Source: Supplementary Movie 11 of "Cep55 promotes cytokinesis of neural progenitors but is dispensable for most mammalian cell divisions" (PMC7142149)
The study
The authors ask which mouse cell types need the protein Cep55 and the ESCRT-III membrane-cutting machinery for abscission, the final cut of the thin intercellular bridge between two daughter cells. They remove these proteins from cultured cells and film the cells dividing.

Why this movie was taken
Chmp4B and Chmp4C are related ESCRT-III subunits that may stand in for each other. This movie belongs to a set in which fibroblasts with or without Chmp4C are filmed, some also depleted of Chmp4B. According to the movie legend, it shows primary mouse tail tip fibroblasts from Chmp4C-knockout animals, treated with pooled control (non-targeting) siRNAs; the main text is less clear about the genotype. It is a single grey phase contrast panel, with no fluorescent marker. An arrow added by the authors marks the intercellular bridge. The printed clock runs from -10 to 110 min over 25 frames, about 5 min apart; what time zero marks is not stated. Scale bar 20 µm.

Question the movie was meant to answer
How does a fibroblast without Chmp4C behave through division, and does it end up as one cell or two?

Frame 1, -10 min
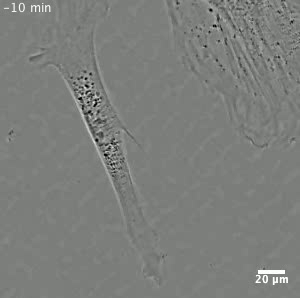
The system is a primary mouse tail tip fibroblast, a crawling connective-tissue cell that grips the substrate through adhesions and actin cables. To divide, such a cell normally loosens these attachments, rounds up, separates its chromosomes on a spindle and pinches in two with an actomyosin ring. The daughters then stay joined by a thin bridge packed with microtubules around a midbody. In many cultured cells, Cep55 at the midbody helps recruit ESCRT-III, whose filaments narrow the membrane until it is cut. This cell reportedly lacks the ESCRT-III subunit Chmp4C, while the control siRNA should leave Chmp4B in place, so the film tests whether the remaining machinery is enough for abscission.

At present the cell is still single, spread and attached: it stretches more than 200 µm, with a broad end, a long tail and a thin side process probably held by an adhesion. Dense organelles, perhaps lysosomes, lipid droplets or mitochondria, gather in two groups around a clearer zone that probably holds the nucleus, where a dark body could be a nucleolus. No rounding, condensed chromosomes or furrow is evident, so it appears to be in interphase, possibly late G2. The large neighbour is flatter and crossed by straight cables, probably stress fibres.

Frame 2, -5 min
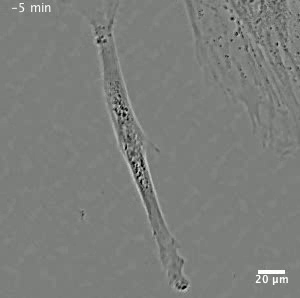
The fibroblast is pulling its edges in, probably the first step of mitotic rounding. Its broad end has collapsed to a narrow neck, leaving thin strands beyond it, and the body has slimmed with a brighter halo along both sides, as expected if cytoplasm is gathering into a thicker column. In other cells entering mitosis, Cdk1 activity dismantles focal adhesions while RhoA-driven myosin tightens the cortex, and that would explain so fast a loss of spread area.

Detachment is incomplete. The cell still spans much of its former length, the side process persists as a fine thread, and the tail tip has bunched into a dense knob, so some adhesions probably still hold.

The clear zone and its dark body are harder to make out. The nucleolus may be dissolving, but thickening could hide it equally well. With no chromosomes resolved, retraction during ordinary crawling remains possible, though the earlier guess of late G2 gains support.

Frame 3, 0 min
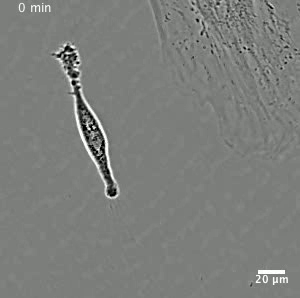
The fibroblast has abruptly let go of most of its substrate and is contracting toward its middle, losing roughly two fifths of its length, from about 200 to 120 µm, in five minutes. Its cytoplasm now fills a thick, spindle-shaped body with a strong halo. Such speed suggests myosin tension recoiling against failing adhesions, which strengthens the case for mitotic rounding. The side process is no longer evident, and faint threads beyond the rounded tail knob are probably retraction fibres, which in other cells mark old adhesions and can guide respreading.

The formerly broad end has crumpled into bleb-like lumps joined to the body by a beaded neck, probably excess membrane and cytoplasm squeezed by a tightening cortex. Blebbing can also accompany cell death, but the central body remains smooth-edged and intact.

Organelles crowd around paler central areas, probably nuclear or early mitotic space. No chromosomes or furrow can be resolved, so the mitotic stage remains uncertain.

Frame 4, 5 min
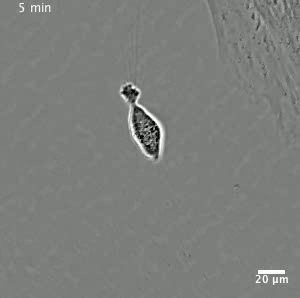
The fibroblast is still rounding, and has halved its length again, from about 120 to 60 µm. Both ends drew in by roughly 25 µm while the body kept its place relative to the neighbour, so the cell is contracting rather than crawling. Several straight threads now run tens of micrometres beyond the former broad end, probably retraction fibres still tied to old adhesions, so the cell is loosened but not free.

The tail and its knob have been drawn into the body, and the beaded, blebbing end has condensed into one compact lobe. This reabsorption fits a tightening mitotic cortex better than death. The constriction below the lobe is left over from the collapsed end; it is not a cleavage furrow.

The paler central areas have given way to granules spread through the body. That could mean the nuclear envelope has broken down, but a thicker cell would also hide a nucleus. No chromosome plate is visible, so prophase or prometaphase is only a guess.

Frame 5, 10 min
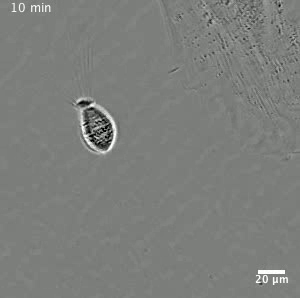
The fibroblast is nearing the end of its rounding. Its length has fallen from about 60 to 40 µm while its width has grown to about 25 µm, so the long spindle has become a plump egg. It has not moved relative to the neighbour, which again means cortical contraction rather than crawling. Shortening is slower than before, as expected once most adhesions are gone and tension is working mainly against internal pressure.

The lobe left from the old broad end has flattened into a small cap against the body, with its narrow neck nearly gone. This continued reabsorption supports the view that the neck was not a furrow. Straight retraction fibres still run beyond the cap, so the cell keeps its anchors there.

A pale band now crosses the middle, roughly perpendicular to the long axis, with dark granules on both sides. It might mark chromosomes aligning or a spindle region that excludes organelles, but similar striping elsewhere in the cell makes metaphase only a possibility. No cleavage furrow is visible.

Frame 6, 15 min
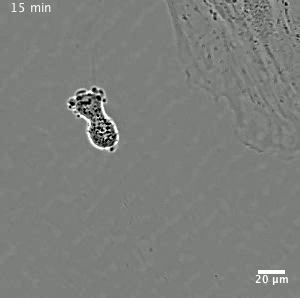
The fibroblast has probably entered anaphase and begun cytokinesis. Its egg-shaped body has lengthened from about 40 to 50 µm and pinched into two lobes, with a waist roughly 14 µm wide where the side was bulging five minutes ago. This constriction lies about 9 µm farther into the body than the old neck, so it is a new furrow. In other cells an elongating spindle signals through RhoA to build an actomyosin ring between the separating chromosomes. The furrow runs roughly parallel to the earlier pale band but about 9 µm to its side, nearer the capped end, and nearly all the lengthening is at that end. The band therefore gives little support for a metaphase plate at 10 min, unless the spindle shifted as the cell elongated.

Blebs crowd the end of one lobe, and a small one sits at the opposite pole. Ring contraction raises internal pressure, and such polar blebs probably relieve it; their placement fits division better than death. The retraction fibres have mostly faded, suggesting weaker anchorage. A dark bar in the blebbing lobe could be chromosomes or organelles. Both lobes still share wide cytoplasm, so Chmp4C's role in abscission is not yet tested.

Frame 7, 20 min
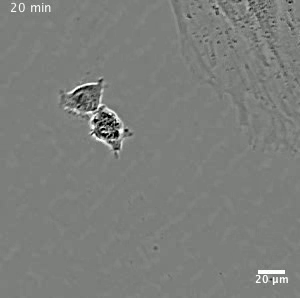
The fibroblast has finished most of its furrowing and its two halves are already respreading, so it is now a pair of daughters that meet at a narrow junction. The wide cytoplasmic waist, about 14 µm across five minutes ago, has closed to a point where the two cell edges abut. The actomyosin ring has probably constricted close to its limit, compacting spindle microtubules into an intercellular bridge, but the bridge is too short or too hidden between the cells to be resolved.

The polar blebs have gone, which fits mitotic cortical tension relaxing and argues further against death. The formerly blebbing daughter has flattened into a sheet with taut edges between pointed corners, probably held by new adhesions. One corner lies near the earlier retraction fibres, which may have guided it. Its sister remains thicker and granular, with short protrusions at its far pole and side.

Furrowing without Chmp4C thus appears normal, as expected for a late-acting ESCRT-III subunit. Abscission cannot be judged yet.

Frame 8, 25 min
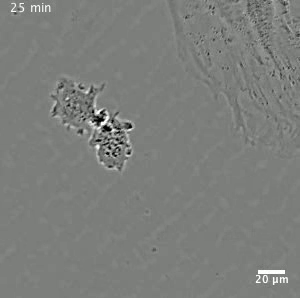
Both daughters are now respreading, and the sister has joined in: its rounded, strongly haloed body has flattened enough to spread out its granules, and its far end has advanced about 10 µm. The first daughter has lost its taut, concave edge and now has an irregular margin with many small protrusions on several sides. In other cells, falling Cdk1 and RhoA activity after mitosis lets Rac-driven actin push the edge outward while new adhesions form, which probably explains this switch from tension to protrusion. A few rounded knobs on the sister could be blebs or ruffles.

The pair's overall span has grown from roughly 60 to 85 µm, yet the daughters still meet at the old furrow. There, a thick, haloed lump about 12 µm across and a dense clump beside it remain, probably cytoplasm and organelles not yet flattened. They are too large to be the midbody and may hide it. No bridge is resolved, so neither its persistence nor abscission can be judged.

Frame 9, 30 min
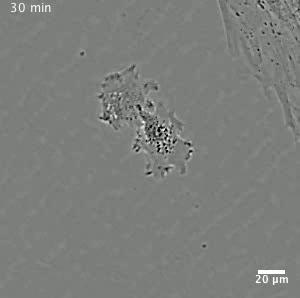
Both daughters are spreading by pushing out thin lamellae, and the sister is catching up. Its width has grown from about 32 to 44 µm, with its granules now gathered in a central mass surrounded by nearly organelle-free cytoplasm. In other fibroblasts, branched actin excludes organelles from such sheets, while microtubules rebuilding around the centrosome draw them inward; both probably contribute here. Dark, irregular patches along both margins are probably ruffles, where protruding membrane lifts before adhesions hold it. The pair has not migrated: the neighbour and the debris shifted with it, so the field moved.

The thick lump at the old furrow has flattened away, supporting the view that it was unspread cytoplasm. A narrow, dense strip about 8 µm long now runs between the daughters, with a small dark body at one end. This could be the intercellular bridge and midbody, but a membrane fold or organelles would look similar. The daughters still touch, so abscission remains untested.

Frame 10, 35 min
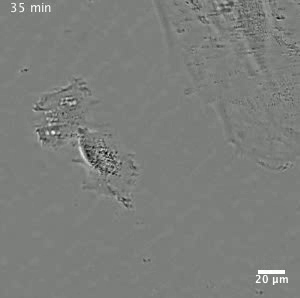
Both daughters keep spreading and are beginning to take on a directional, crawling shape. Against the debris, which shifted with the field, the pair's span has grown from about 90 to 105 µm. Most of the gain is at the sister's far end, where a narrow protrusion with a dense tip has advanced roughly 10 µm. One flank of the sister has instead smoothed into a haloed edge with a thin spike left where ruffles stood, so protrusion there has probably given way to contraction. The first daughter has a straighter edge between two corners, probably actin under tension between new adhesions. Its bright spots may be vacuoles or macropinosomes.

The daughters still meet at the old furrow, where a dark body a few micrometres wide persists, a candidate midbody or a clump of organelles. The strip seen beside it is no longer distinct, but sideways smearing of this frame could hide it, so this is no evidence of abscission.

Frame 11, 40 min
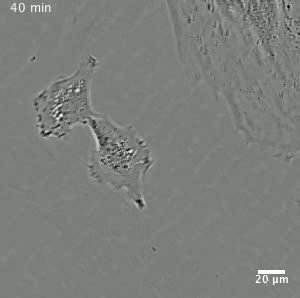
Both daughters are spreading into polarised, crawling shapes while still held together at the old furrow. Measured against the debris, the junction has stayed put while the far ends advanced in opposite directions. The first daughter pushed a corner out about 9 µm into a blunt protrusion, and the sister's dense-tipped one gained about 11 µm, taking the pair's span to roughly 115 µm. Dark, ruffle-like patches mark both outer margins, whereas the edges facing the junction are smooth and concave. Actin is probably driving protrusion outward, with contractile cables spanning the adhesions behind it.

This opposed pulling may tension the connection, which narrows to about 9 µm. That is too wide to be a bridge alone, so it is probably overlapping lamellae, although residual or reopened cytoplasmic continuity cannot be excluded. The dark body, now elongated to about 7 µm, lies just on the sister's side and remains only a candidate midbody. The daughters have not separated, so abscission is still unproven.

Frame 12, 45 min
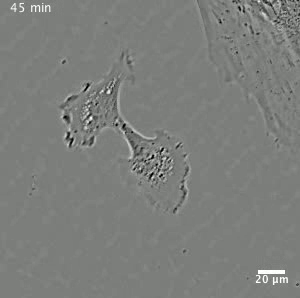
The daughters are becoming more strongly polarised, each protruding on its outer side and drawing in where it faces the other. The sister's narrow, dense-tipped protrusion has been absorbed into a broad, organelle-poor lamella, with the notch beside it filled by up to 10 µm. A dark ruffled rim now marks its leading edge, so actin assembly, probably Rac-driven, has spread along the whole front. The first daughter's corner has advanced about 6 µm and fanned out, with lobed ruffles around its outer margin.

The sister's irregular flank beside the junction has become a smooth, haloed arc continuous with the first daughter's edge, so its rear now tapers like a crawling cell's tail. Myosin tension between adhesions probably explains this. The connection has narrowed slightly, to roughly 6–8 µm, and remains unbroken.

The elongated dark body is now several separate granules along this neck, which favours organelles over a single midbody. No bridge is resolved, so abscission remains unproven.

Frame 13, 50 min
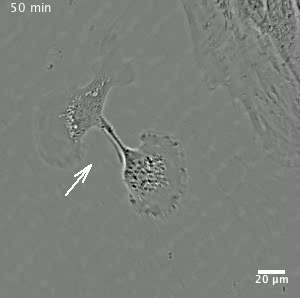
The daughters have drawn their shared neck out into a thin strand, which the authors' arrow now marks as the intercellular bridge. It is roughly 25 µm long and narrows to about 3 µm, from 6–8 µm five minutes ago. The cell bodies moved apart only slightly, so much of this change comes from the sister's tapered rear pulling cytoplasm back toward its body, probably through myosin contraction. The strand's sharp halo and taut, nearly straight course suggest a thick cord under tension, which weakens the overlapping-lamellae idea.

Each daughter's outer edge has advanced several micrometres beyond its granules. The sister's is finely ruffled, while the first daughter's is a broad, faint sheet, probably very thin lamella, so outward traction likely tensions the bridge.

A dense spot near the first daughter's end could be a midbody or stranded organelles. The strand is unbroken: a bridge has formed without Chmp4C, but abscission has not been seen.

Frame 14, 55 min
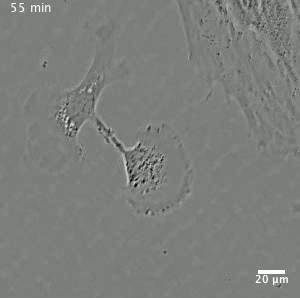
The sister daughter is crawling away, and its pull is lengthening the strand that joins the pair. Measured against the debris, the sister's granular body has moved about 4 µm outward and its leading edge about 8 µm. The first daughter's end of the strand has barely moved, so the strand has grown from about 28 to 33 µm. The sister's rear is now a straight, haloed edge, consistent with myosin tension behind an actin-driven front. The first daughter also keeps spreading through its very thin outer lamella and a faint process from one corner.

The strand has lost its smooth outline, with dense segments and small side projections over its middle and the part nearer the first daughter. These are probably ruffles or trapped cytoplasm, and suggest that it still contains more than a compact microtubule bridge. A paler notch near the middle might flank a midbody, but no bare gap opens and neither part recoils, so abscission is still not shown.

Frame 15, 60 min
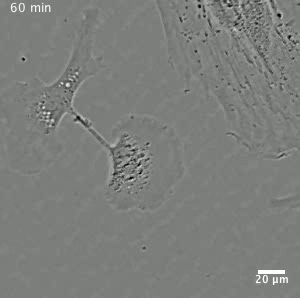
The sister daughter keeps crawling outward and stretching the bridge, which has grown from about 33 to 39 µm. Measured against the debris, which shifted with the field, the sister's end moved about 6 µm and its leading edge about 10 µm, while the first daughter's end moved only about 2 µm. The sister's dark marginal ruffles have largely subsided into a smooth, faint rim, probably because its lamella now adheres better. The first daughter is also pulling away, with its long process extended roughly 9 µm.

The bridge is clearing from the sister's side. That half is now smooth and even, while dense material and small side projections remain in the roughly 14 µm nearest the first daughter. Cytoplasm has probably drained or been pulled out as the strand stretched. A compact dark spot there could be the midbody or residual cytoplasm; the pale notch seen earlier did not persist, so it probably did not mark one. The bridge remains straight and continuous, without abscission.

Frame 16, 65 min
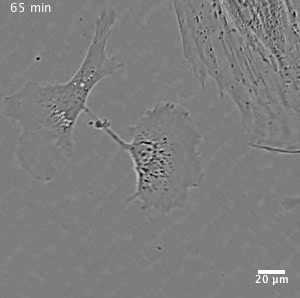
The bridge has changed abruptly on the first daughter's side, the first sign that abscission may be under way. The roughly 12 µm next to that daughter, packed with dense material five minutes ago, is now a faint thread perhaps 1 µm wide. The material has shifted about 7 µm toward the sister and rounded into three bleb-like beads, while the bridge beyond them stays thick and straight.

This is not simple stretching, because the bridge's ends have moved apart by only a few micrometres. Either this arm has narrowed and squeezed its cytoplasm along, or it has been cut, with the sister's stump recoiling and leaving a membrane tether or retraction fibre. In other cells, ESCRT-III narrows and cuts one arm beside the midbody first; here Chmp4B could be supplying that activity. The largest bead may contain the midbody.

The thread appears continuous, so separation is unproven. The sister still protrudes, its margin ruffling again, so traction probably persists.

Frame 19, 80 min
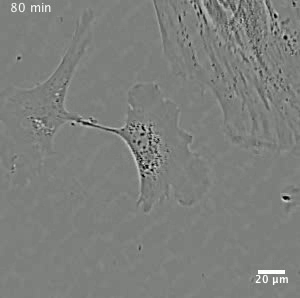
The daughters are still joined, and the strand has thickened again on the first daughter's side, so the thin thread of 65 min was not the final cut. At 70 min a tapered process ran from the first daughter into the thread, with a faint unbroken line linking it to the dense bodies; by 80 min this arm is a continuous, dense cord. Cytoplasm probably re-entered a narrowed bridge, or the first daughter protruded along it. If a cut had already occurred, the process could simply overlap the sister's stump, so the recoil idea is weakened but not excluded.

The strand spans roughly 45 µm, no longer than at 65 min, but has swung because the sister's rear moved sideways by over 10 µm. Two broad lamellar lobes pull the sister forward, behind a smooth, taut rear edge. The largest dense body was carried a further 7 µm or so toward the sister by 75 min. One small bead instead stayed fixed on the substrate, first beside the thread and then reached by the swinging strand, so it is probably a shed or adhering fragment, not the midbody.

From 70 min the sister's granules ring a clear oval containing dark bodies, probably a re-formed nucleus with nucleoli: interphase has probably resumed before abscission is evident.

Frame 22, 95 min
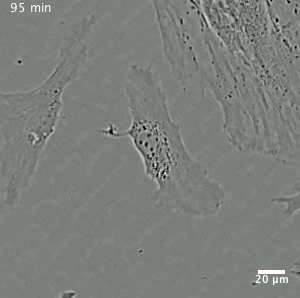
The daughters have visibly separated: after staying joined through 90 min, their bridge parted by 95 min, leaving a bare gap of about 30 µm. The break lies on the first daughter's side of the dense bodies. These had crept about 4 µm toward the first daughter between 80 and 90 min, then sprang roughly 20 µm toward the sister. The first daughter's corner withdrew about 10 µm into a smooth edge, so recoil on both sides points to a connection under tension until it failed. The earlier cut considered for 65 min therefore looks unlikely.

The sister keeps a stump about 22 µm long, and its dark, spiked knob may contain the midbody. Between knob and cell the stump is only a faint thread where a dark cord ran at 90 min, so this second arm is also failing or thinning. The small bead has left the substrate too, so it was probably attached to the strand by then. The sister has lost its trailing lobe and now spreads at both ends, one narrow lamella and one broad.

Without Chmp4C, this cell became two about 75 min after furrowing. In human cells CHMP4C mainly helps delay abscission, so its loss need not block the cut [PMC4475061]. Chmp4B may have supported the cut, but human fibroblasts can also rupture a bridge by traction without ESCRT [PMC5823655], and the film cannot tell these apart.

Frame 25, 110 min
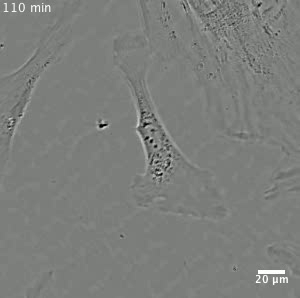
The sister has lost its hold on the end of its bridge stump, so the dense knob now lies outside both daughters, probably as a midbody remnant. At 100 min the stump had shortened: the knob had been drawn about 8 µm toward the sister, and only a faint speck lay in the 6–7 µm between them, so a thin link may still have held. After that the knob stayed within about 5 µm of its place while the sister's edge withdrew another 15 µm or so, leaving a bare gap of about 22 µm and a small pointed nub at 110 min. The second release thus probably came around or soon after 100 min.

In other cells, ESCRT-III can cut both arms flanking the midbody and release a remnant [PMC9730121]. Chmp4B may have done so here, but traction could have torn this arm too, and an unresolved tether cannot be excluded.

The sister's narrow lamella advanced about 10 µm and the far corner of its broad one about 25 µm, while its middle narrowed, so it is stretching into a bipolar cell. Its nucleoli-like bodies persist and the daughters stay apart: this fibroblast without Chmp4C ends as two cells, although one division cannot show whether timing was normal.

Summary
A dividing fibroblast must release its adhesions, pinch in two, and then resolve the remaining bridge, through membrane-cutting machinery, daughter-cell traction or both. This cell, reportedly lacking Chmp4C, began spread over more than 200 µm (-10 min), then retracted and rounded until 10 min, probably as myosin tightened its cortex while adhesions failed. A furrow with polar blebs appeared at 15 min and had closed to a narrow junction by 20 min; the chromosomes were never resolved. The daughters respread with ruffled lamellae (25–45 min) and pulled in opposite directions, drawing their junction into a visible bridge by 50 min that stretched to roughly 40–45 µm (60–90 min). The bridge thinned beside the first daughter at 65 min without breaking and had thickened again by 80 min; the sister showed a probable interphase nucleus from 70 min. The bridge parted by 95 min with recoil on both sides. The sister's side was a faint thread at 95 min and little more than a speck at 100 min, and at 110 min a dense knob lay free between the cells.

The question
The movie answers the outcome clearly for this one cell: it ends as two. Rounding and furrowing look ordinary (-10 to 20 min), much as in the paper's wild-type fibroblast film, the bridge is continuous through 90 min, and a bare gap appears by 95 min, about 75 min after furrow closure. It answers the mechanism only partly. Chmp4B, presumably present with control siRNA, may have made the cut, but no ESCRT protein is visible, and human fibroblasts can rupture a bridge by traction without ESCRT [PMC5823655]. CHMP4C itself mainly helps delay abscission in human cells [PMC4475061], so separation without it is not surprising. In companion films, the wild-type cell parted about 40–50 min after its furrow appeared; one Chmp4C-knockout cell given Chmp4B siRNA parted after about 35 min, and another formed a bridge but merged back into one cell. Chmp4B is thus not clearly essential, but residual protein is possible and single cells cannot set normal timing. The genotype also rests on the legend.

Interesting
1. The bridge thinned at 65 min and refilled by 80 min. Narrowing may be reversible before the cut, although a daughter's process growing along the thread could look the same (moderate to low confidence). Membrane and tubulin markers, with photobleaching across the bridge, would test continuity.

2. The bridge failed on both sides of a dense knob, first by 95 min and then around or soon after 100 min, while the daughters crawled apart. The knob followed the sister until 100 min, then stayed put. This could be two-sided abscission releasing a midbody remnant, or two ruptures. The sequence is fairly certain, the knob's identity less so. Midbody and Chmp4B markers, plus reduced traction (soft substrate or mild myosin inhibition), would help separate these.

3. The daughters looked different inside: the first had bright, vacuole-like spots and the sister dense granules (35 and 60 min). The bright spots were fewer by 90 min, and in the wild-type film both daughters carry them, so the difference may be transient or reflect thickness rather than unequal inheritance (low confidence). Lysosome and dextran-uptake labels, followed through many divisions, would test this.

